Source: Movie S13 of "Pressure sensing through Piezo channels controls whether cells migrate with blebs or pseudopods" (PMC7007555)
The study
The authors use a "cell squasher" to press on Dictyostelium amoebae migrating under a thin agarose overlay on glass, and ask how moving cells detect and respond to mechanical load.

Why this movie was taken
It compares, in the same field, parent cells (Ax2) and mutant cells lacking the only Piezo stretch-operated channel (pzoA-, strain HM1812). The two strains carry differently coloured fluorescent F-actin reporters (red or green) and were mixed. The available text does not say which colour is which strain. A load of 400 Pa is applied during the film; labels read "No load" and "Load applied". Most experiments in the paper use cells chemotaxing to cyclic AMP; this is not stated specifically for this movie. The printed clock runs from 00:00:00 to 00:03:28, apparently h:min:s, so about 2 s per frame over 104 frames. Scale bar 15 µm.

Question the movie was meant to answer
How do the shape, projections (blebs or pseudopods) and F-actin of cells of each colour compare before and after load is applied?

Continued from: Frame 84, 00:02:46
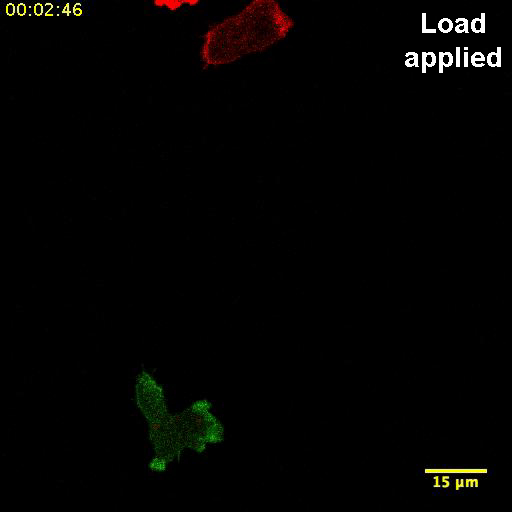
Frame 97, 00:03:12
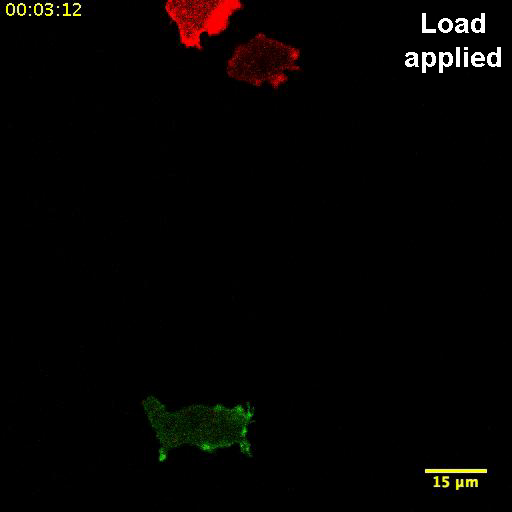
The larger cell now runs along one main axis: its broad lobe advances about 8 µm while the rear shortens and loses F-actin. The small knob I called part of the split front shrinks to a bright trailing foot, probably a last adhesion, so it was losing the competition. The leading lobe stays F-actin-rich until about 188 s, then flattens into a straight edge with a patchy actin rim and spiky corners. A new F-actin-rich knob on the flank persists. Gradual growth with no detached cortex favours Arp2/3-driven protrusion over blebbing.

The smaller cell only seems smaller: at 168 s it and its distance from the larger cell shrink by the same proportion, confirming the change of magnification, and its real footprint stays near 255 µm². Its rear upper flank draws out a corner by 182 s. At 184–186 s the concave notch between this corner and the tail fills with a small, faint-edged bulge, marked by the authors' asterisk, and by 190 s F-actin backs the new edge. This is probably another bleb, though I cannot resolve an old cortex line. By 192 s the cell is rounder and has pushed out F-actin-rich knobs on its front and lower edges, probably pseudopods, so both modes may coexist. The third cell, now more fully in view, keeps ragged actin-rich lobes. Strain identity remains unknown.

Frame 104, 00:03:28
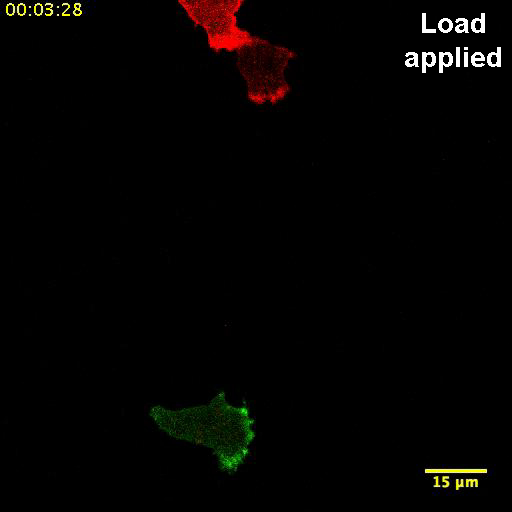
The smaller cell turns to follow its lower-edge knobs, which become its new front, while its former leading corner loses F-actin. Both knobs keep dense F-actin as they advance about 4–5 µm over 16 s, and by 208 s the cleft between them is largely filled by a continuous F-actin-rich edge. Gradual, actin-filled growth supports the pseudopod reading, so this cell has not switched permanently to blebbing under load. From about 202 s the third cell pushes an actin-rich lobe against its rear; this may be following, as in cAMP streaming, or a chance collision.

The larger cell resorbs its trailing foot by about 200 s, consistent with release of a last adhesion, and tapers behind. A flank knob grows and then fades, while F-actin builds at the opposite corner and spreads into a broad, scalloped front, probably Arp2/3-driven.

Under load, only the smaller cell blebbed convincingly, in separate episodes, and the authors' asterisks all lie beside it. Without strain identity or more cells, this cannot be assigned to Piezo.

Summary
These Dictyostelium amoebae move by Arp2/3-driven actin protrusion and, probably, myosin II contraction. Contraction also raises internal pressure, which can tear membrane off the cortex as a bleb. Piezo could link load to blebbing, but no calcium or channel activity is shown here.

Before load (0–42 s), both cells crawl with F-actin-rich pseudopods. After load arrives (about 44 s), the smaller cell blebs at 56–58 s, leaving an F-actin line across the bleb's base, and rebuilds its cortex within about 4 s. It blebs again at 68–72, 112, 122 and 144 s, each time filling a concave edge over old cortical F-actin, and probably at 184–186 s. Between blebs it keeps F-actin-rich corners and knobs, and by 192–208 s actin-filled knobs form a new front.

The larger cell never clearly blebs, although part of it lies outside the field for most of 64–106 s. Its fronts compete until about 120 s, and one broad, actin-edged front dominates by 146 s. It then crawls on, tapered behind, through 208 s. Field shifts, blur near 150 s, and a drop in magnification at about 166 s that leaves the scale bar unchanged complicate shapes and speeds.

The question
The movie answers this partly. Before load, both reporters mark actin-driven protrusions without a clear bleb. Under load, the smaller cell adds repeated, brief blebs with detached cortical F-actin to its pseudopods, and changes between angular, triangular and rounder forms. The authors' asterisks mark six such episodes, all beside this cell. The larger cell keeps actin-filled pseudopods; it was already lobed before load, is most branched at about 104–145 s, then repolarises. Neither cell's footprint visibly spreads (about 270 and 400 µm² before load and much the same after). The third cell, sharing the smaller cell's reporter, looks ragged and actin-rich, but saturation could hide blebs.

If Piezo is needed for blebbing, the smaller cell would be Ax2, but inferring strain that way is circular. There is one well-resolved cell per reporter. In other work, confined Dictyostelium blebs appear and regain cortex in under a second or so [PMC5051935], so frames 2 s apart could miss some in the larger cell. The movie cannot establish Piezo's role.

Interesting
1. The smaller cell's blebs start on concave edges, near its tail (56 and 68–70 s), behind a pointed lobe (112 s), in a notch (122 s) and behind the leading knob (144 s). Elsewhere, chemotaxing Dictyostelium also bleb preferentially from concave regions, where membrane tension helps detachment [PMC5532237]. I am fairly confident of the pattern, less of its cause. Faster imaging of membrane and F-actin, with edge curvature measured over many cells, would test it.

2. The larger cell keeps several fronts in play under load (60–120 s), then settles on one (128–146 s). Load might prolong front competition, with later adaptation. Confidence is low, because its front had split to a similar degree before load. Counting fronts in many loaded and unloaded cells of known strain, with Ras or PI3K activity reporters, would test this.

3. The third cell pushes an F-actin-rich lobe towards and then against the smaller cell's rear (192–208 s), as the smaller cell turns away. The turn begins before contact (about 202 s), which argues against contact alone as its trigger; cAMP-guided following or chance remain. Confidence is low. Tracking many encounters, with a cAMP reporter or cells unable to make or sense cAMP, would separate these.

